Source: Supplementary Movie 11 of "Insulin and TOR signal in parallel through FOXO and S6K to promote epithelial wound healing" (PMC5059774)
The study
The authors use a laser to destroy one or a few cells in the epidermis of living, anaesthetised third-instar Drosophila larvae, film what follows, and test what insulin and TOR signalling, including the transcription factor FOXO, do in it.

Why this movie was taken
To compare myosin II after wounding at two FOXO levels. Magenta is Sqh-mCherry, the non-muscle myosin II regulatory light chain, expressed from its own promoter; the paper notes that intense puncta appear with all its mCherry constructs. Panel A (left): FOXO over-expressed in the epidermis (A58-Gal4, UAS-foxo). Panel B (right): homozygous foxo deletion (foxo Δ94/Δ94). There is no control panel. Each frame is a confocal projection of 57 planes, 0.28 µm apart. Each panel has its own clock in minutes relative to wounding: A starts at -4 and ends at 224, B starts at -6 and is blank in the last frame. Scale bars 20 µm. The caption does not give the wound size; most of the study used single-cell wounds.

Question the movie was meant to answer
Does the level of FOXO make a difference to where myosin II is found after a wound, and to how this changes over time?

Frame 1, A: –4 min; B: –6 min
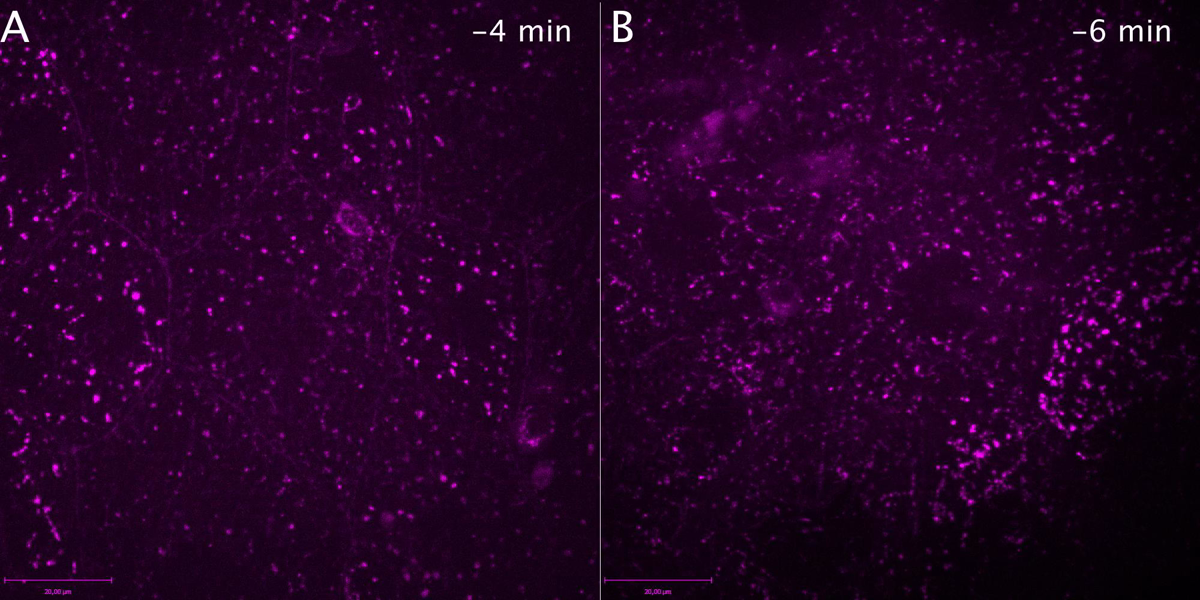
The larval epidermis is a single sheet of large, flat, polygonal cells that secrete the overlying cuticle and are joined by apical junctions. Non-muscle myosin II pulls on actin there, and a modest junctional pool helps hold cell borders under tension. In other wounded epithelia, and in earlier work on this one, neighbours of a lost cell gather actomyosin into a contractile cable at the wound edge while they also extend protrusions; calcium entry and Rho signalling are likely triggers. FOXO, which insulin signalling keeps out of the nucleus, could influence this machinery through transcription. The experiment compares excess FOXO with none, so without a control neither panel shows the normal response.

Both sheets are still intact and unwounded. In the FOXO-overexpressing epidermis, Sqh-mCherry runs faintly along borders that meet at vertices and outline a cell roughly 40 µm across, which fits low resting junctional myosin and no cable. A small ring-like body near one border may be another cell type or perinuclear signal. In the foxo mutant, borders are barely traceable and puncta are denser, crowding on one side. Those puncta occur with all the mCherry constructs, so they are probably aggregates or vesicles rather than contractile foci, and this baseline difference cannot yet be credited to FOXO.

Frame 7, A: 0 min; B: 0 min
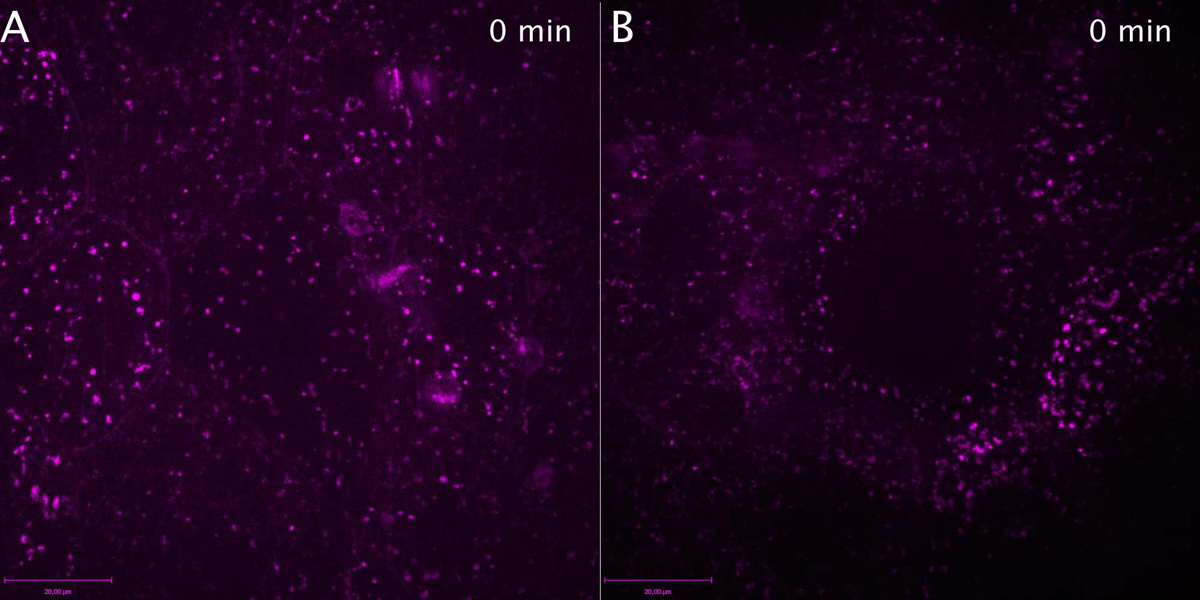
The laser has removed cell contents in the foxo mutant, leaving a roughly round gap about 30 µm across where puncta and diffuse Sqh-mCherry are both gone. It takes in a smaller puncta-free patch seen before wounding, probably the target cell's nucleus, but is not centred on it. Surrounding cells have not built a cable: the margin carries only scattered puncta and no continuous line. That is expected this early, since myosin must still be activated and assembled on actin. The whole mutant field is dimmer, so bleaching or a focus shift may hide weak edge myosin.

In the FOXO-overexpressing sheet, the central cell has lost some of its fine haze and looks slightly darker, probably marking the wound. Its faint borders and vertices hold their places, without obvious recoil or recruitment. Several bright, streaked bodies have appeared within four minutes, too fast for epidermal remodelling; they are probably hemocytes moving beneath the sheet. The ring-like body seen before wounding has not moved, so it need not be one of them.

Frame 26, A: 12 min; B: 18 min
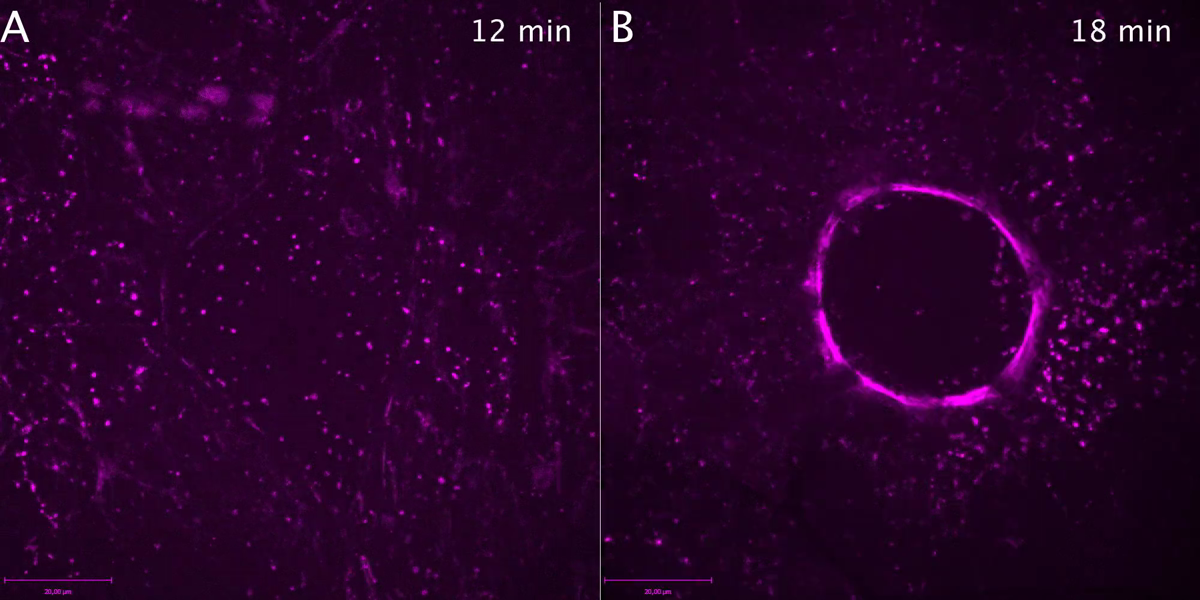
Neighbours of the wound in the foxo mutant have assembled a contractile myosin cable. By 6 min, Sqh-mCherry marked the angular borders to one side of and below the wound, often as paired strands, perhaps the two sides of a junction; the 12 min image repeats the 6 min one and adds nothing. By 18 min it forms a bright, nearly closed ring. Myosin's outline has also rounded and shrunk from roughly 50 to 40 µm, as expected if tension straightens the edge and pulls it inward. So fast a build-up probably reflects recruitment of existing myosin, perhaps through Rho, rather than new synthesis. The earlier 30 µm gap was therefore not the neighbours' edge: puncta outside it but inside these borders probably lay in the dying cell, and most are now gone.

In the FOXO-overexpressing epidermis the wounded cell becomes plain. At 4–8 min it is a smooth polygon among finely speckled neighbours, so it has lost its fine myosin but kept its stationary puncta. The neighbours' speckle subsides by 12 min, perhaps with a change of depth, leaving faint fibres but no cable. In the study's control single-cell wound (Supplementary Movie 2), border myosin is patchy at 6 min and nearly continuous by 9–12 min. Early border myosin is therefore normal, and the excess-FOXO wound looks late, though wound severity could contribute.

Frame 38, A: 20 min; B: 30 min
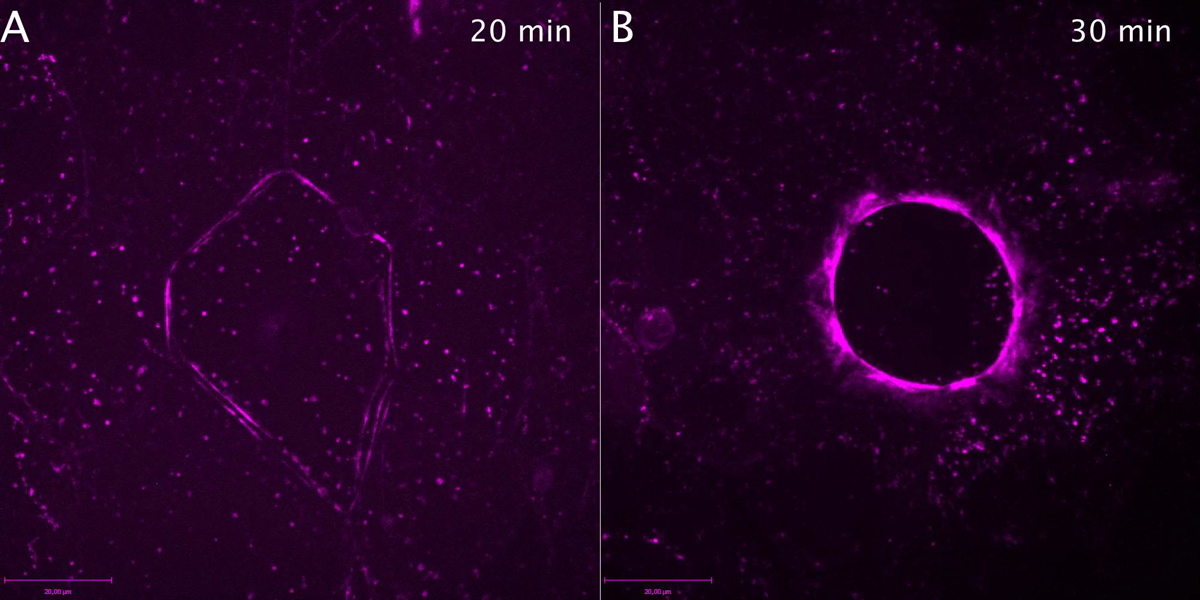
Neighbours of the wound in the FOXO-overexpressing epidermis have begun recruiting myosin. By 16 min Sqh-mCherry traces a faint polygon that brightens by 20 min, and some faint fibres seen at 12 min lie on it, so those were probably early wound-bordering junctions. The pool is thin, patchy and paired along several sides, like the mutant at 6 min. The outline, about 42 by 60 µm, stays angular and hardly shrinks, so any tension is not yet enough to round or visibly move the edge. Puncta persist inside, as they do in the control's wounded cell, so they are a poor guide to how much content the target cell lost.

The foxo mutant's cable is working: the ring narrows from about 40 to 35 µm while thickening, and myosin spreads outward in feathery strands, probably along the neighbours' cortex. Its remaining breaks may mark boundaries between cells. At about 20 min, then, excess FOXO goes with weaker, later edge myosin, though wound severity or reporter level could contribute.

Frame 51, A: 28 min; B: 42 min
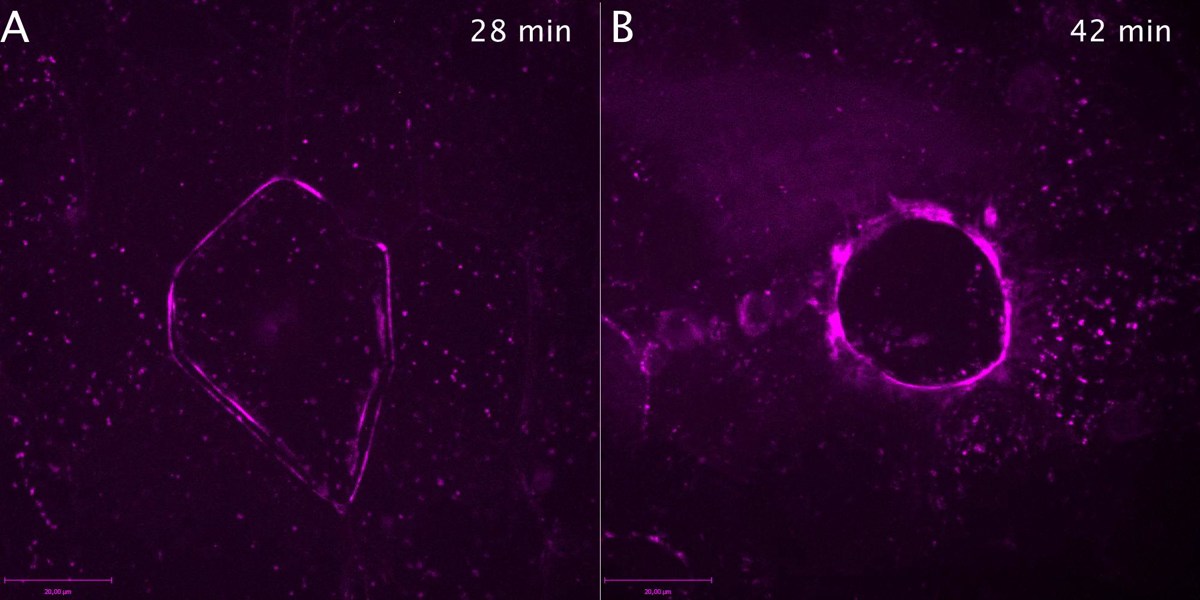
In the foxo mutant, the neighbours' actomyosin ring keeps closing, but more slowly: its opening narrows from about 35 to 32 µm in 12 min, against 5 µm over the previous 12. Most of the advance comes from one side while the opposite edge hardly moves, so pull or resistance probably differs among neighbours. Sqh-mCherry has also become uneven, gathering into thick clumps joined by thin strands; each cell may be contracting its own segment, or the cable may be starting to break up. New round bodies about 7 µm across appear between a nearby border and the wound, fitting hemocytes beneath the sheet. A broad haze appears too, perhaps deeper tissue entering the projection.

Neighbours in the FOXO-overexpressing sheet sharpen their myosin outline modestly. It stays angular, with one side still almost unlabelled and two strands visible along others. Its width across the middle falls only from about 40.5 to 39.6 µm, so the edge has begun to creep but contraction is slight. Even at 28 min it carries about half the edge signal the mutant had by 18 min, so a short delay alone is a poor explanation. A puncta-filled cluster, probably hemocytes, lay just outside the bare side at 24 min and had gone by 28 min.

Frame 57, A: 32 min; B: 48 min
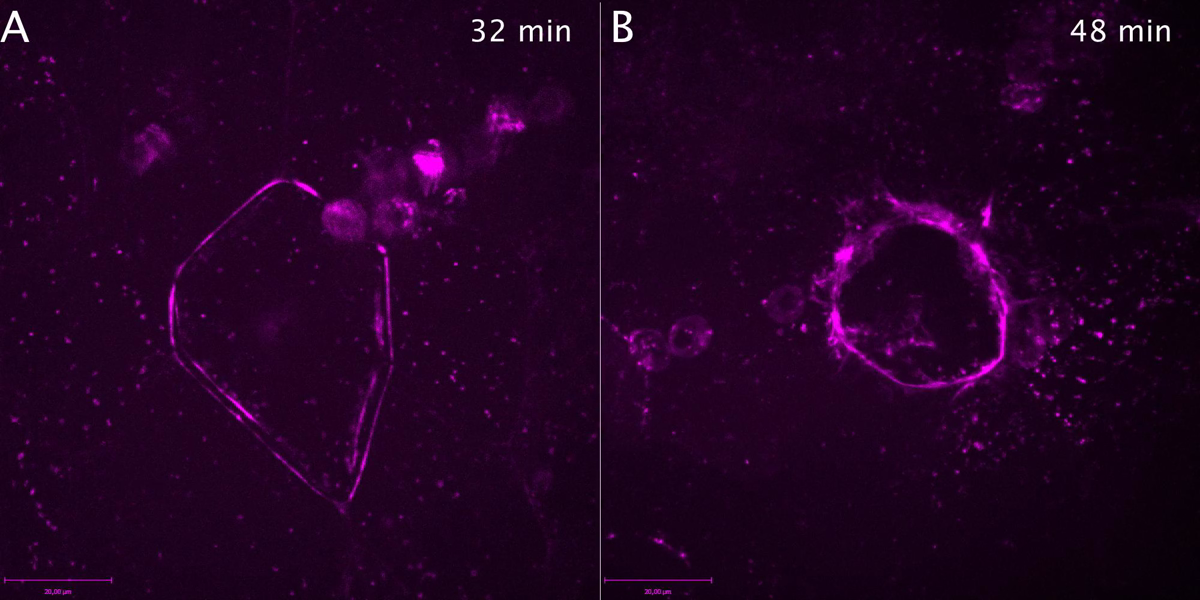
Myosin-containing round cells, probably hemocytes, have again reached the FOXO-overexpressing wound. Several bodies about 8–9 µm across appear within 4 min, two of them over the margin side with least myosin; circulating larval hemocytes are known to stick to wounds they happen to meet (PMC8728012). Sqh-mCherry is driven by its own promoter, so they would carry it too. They now hide that gap, so whether its epidermal cells recruit myosin cannot be judged. Elsewhere the paired, angular outline barely changes in 4 min.

In the foxo mutant, the neighbours' ring keeps closing at its recent pace, from about 32 to 31 µm in 6 min, but has lost its smooth roundness. Its edge is flattening into straighter segments and fraying into strands, with sparse myosin threads inside the lower part. Tension is probably becoming uneven as the cable reorganizes; the threads could be advancing cell fronts or debris. Round bodies lie outside this ring too, so these cells appear near wounds at both FOXO levels. The earlier haze has vanished, favouring a passing deeper structure or focus change over an epidermal myosin response.

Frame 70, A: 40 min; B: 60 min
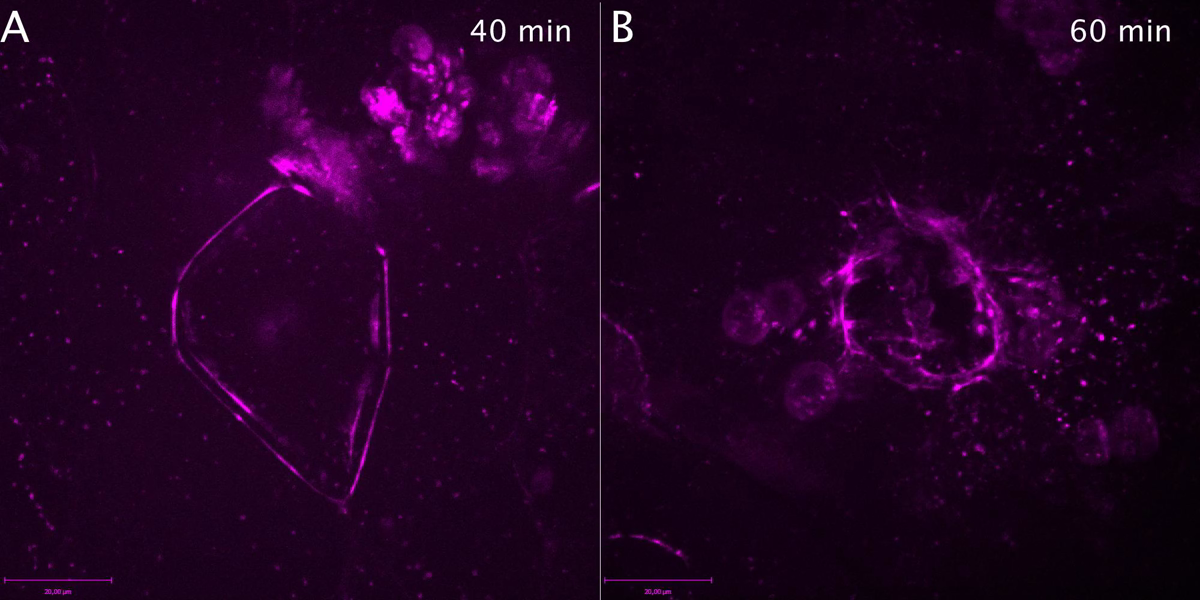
The foxo mutant's neighbours are shifting myosin from a coherent cable to a looser network while the wound goes on closing. Between 54 and 60 min, the Sqh-mCherry ring thins and breaks into short strands and clumps, while patches and threads spread into the gap, including a meshwork near its centre. The ring still narrows at its earlier pace, from about 31 to 29 µm across in 12 min. Losing an even cable has therefore not stopped the advance; cell fronts may be moving in, but debris or hemocytes could give the same threads. Round, probably hemocyte-like cells now gather beside the wound; one has held its place since 48 min, suggesting attachment.

In the FOXO-overexpressing sheet, the round cells shifted from the margin to over the wound by 36 min and left larger clusters just outside by 40 min, so they were passing rather than sticking. They exposed a side with barely a trace of myosin, confirming that this gap is real. The outline is still angular but creeping inward, losing about 1 µm of width since 32 min. On the lower side its inner strand has begun to peel away from the outer line, from about 1.5 to 2.2 µm apart, so the two are separate structures.

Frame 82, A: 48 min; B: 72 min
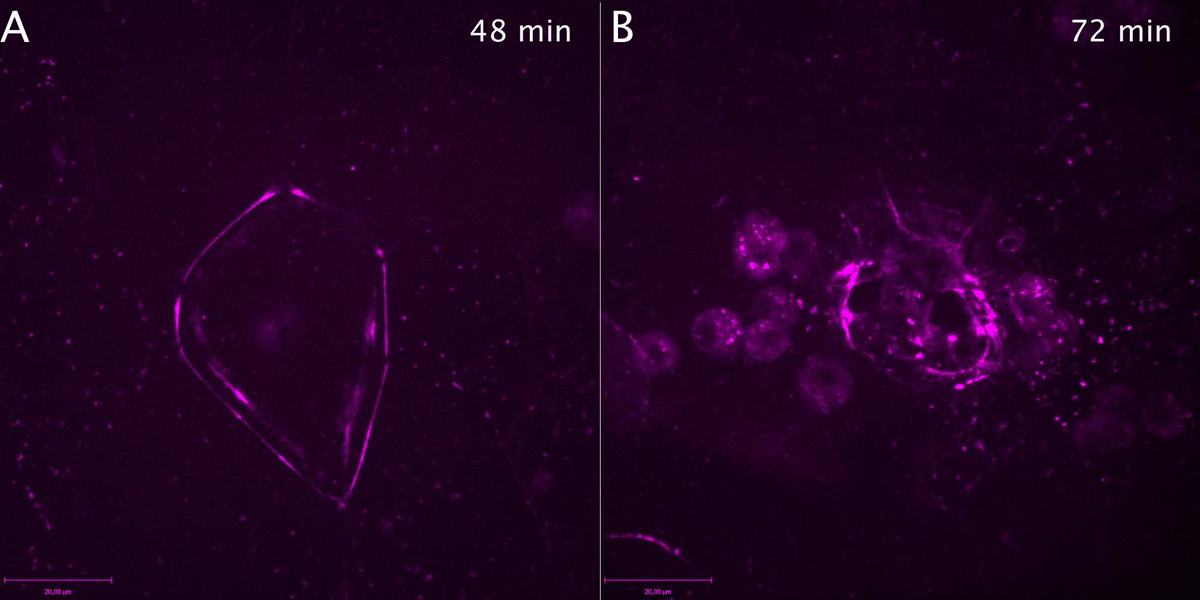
In the foxo mutant, neighbours are covering the gap piecemeal rather than drawing one ring shut. By 72 min, speckled Sqh-mCherry material fills its middle, leaving two main dark openings. The cable's upper arc has dissolved into a faint meshwork, with strands converging on it from outside that probably mark neighbour borders, while thick clumps persist on both flanks. The width hardly changes, at 26–27 µm between the flanks, but the height falls from about 30 to 24 µm, so cells close in from the upper and lower sides. Round, probably hemocyte-like cells also accumulate nearby, some full of bright puncta that may be granules or engulfed debris; similar cells beneath the gap could contribute to the filling.

In the FOXO-overexpressing sheet, the clusters drift away without attaching. The weak side now shows a thin thread of myosin spanning two vertices, where faint outside borders meet it. That suggests one neighbour recruits poorly, so each cell sets its own segment. The outline creeps in by about another micrometre. Its inner strand, patchier now, moves faster and lies about 3 µm inside the outer line on the lower side. It could be the neighbours' leading front running ahead of their junctions, or the dead cell's shrinking remnant.

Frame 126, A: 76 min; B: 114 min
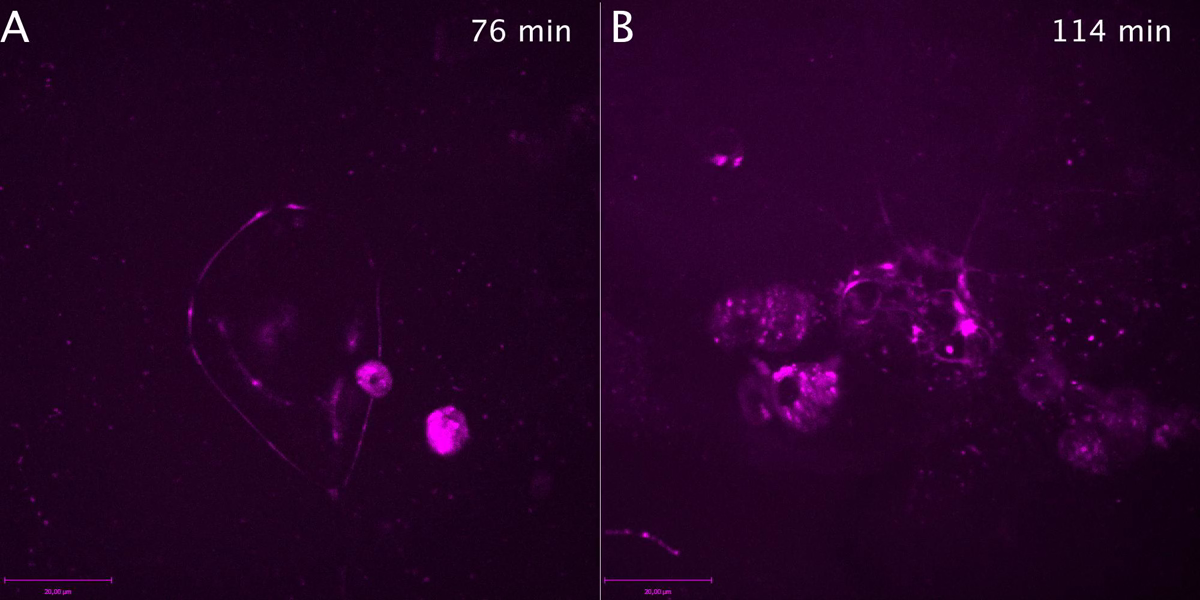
Neighbours in the FOXO-overexpressing epidermis draw their edge inward faster as its myosin fades. The width across the middle falls from about 38 to 34 µm, quicker than before 48 min, and the outline loses its corners as sides curve more smoothly. Meanwhile Sqh-mCherry dims, the inner strand fragments and the weak side all but disappears. Background puncta dim too, so bleaching may exaggerate myosin loss. On the lower side the inner strand travels much farther than the outer line, and the two end about 6 µm apart. If it is the neighbours' front, protrusions may be leading; if it is the dead cell's remnant, that cell is shrinking away. A modest myosin pool may also suffice to pull.

In the foxo mutant, the ring has given way to a compact network. Its lower arc and left flank thin, thin strands cross the gap, and by 114 min two small rounded openings remain, with one dense knot on the right flank. Neighbours are probably still covering the gap in pieces, though a hemocyte could form one opening.

Most round, probably hemocyte-like cells vanished from beside this wound at 84 min and others appeared by 90 min, so my earlier suggestion of stable attachment was too strong.

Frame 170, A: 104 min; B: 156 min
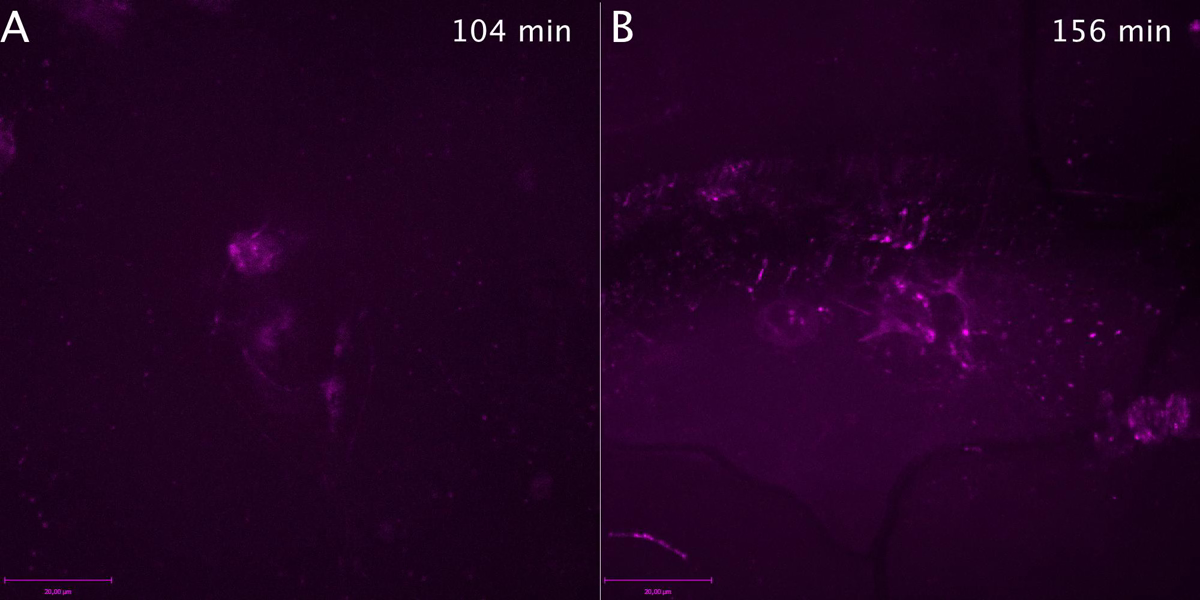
Neighbours in the FOXO-overexpressing epidermis keep drawing their edge inward, and faster: the width across the middle falls from about 34 µm at 76 min to 28 µm by 100 min. Their Sqh-mCherry outline fades progressively over the same period, and by 104 min only fragments and very faint lines remain at a wound that is still wide. The cable may be disassembling, though bleaching probably contributes. Advance that quickens as edge myosin falls points to protrusion or other help besides the visible cable. On the lower side the inner strand still lies about 7 µm ahead of the outer line, so the outer line has not caught it. Whether the strand is the neighbours' front or target-cell remnant remains open.

The foxo mutant's myosin network compacts from about 28 to 21 µm. Its dense knot persists to 138 min and then disperses, leaving strands around small openings, consistent with late, piecemeal covering. The streaks and dark seams appearing at 156 min are too sudden for remodelling; the tissue probably folded or moved.

Round, puncta-filled cells, probably macrophage-like hemocytes, keep coming and going at both wounds.

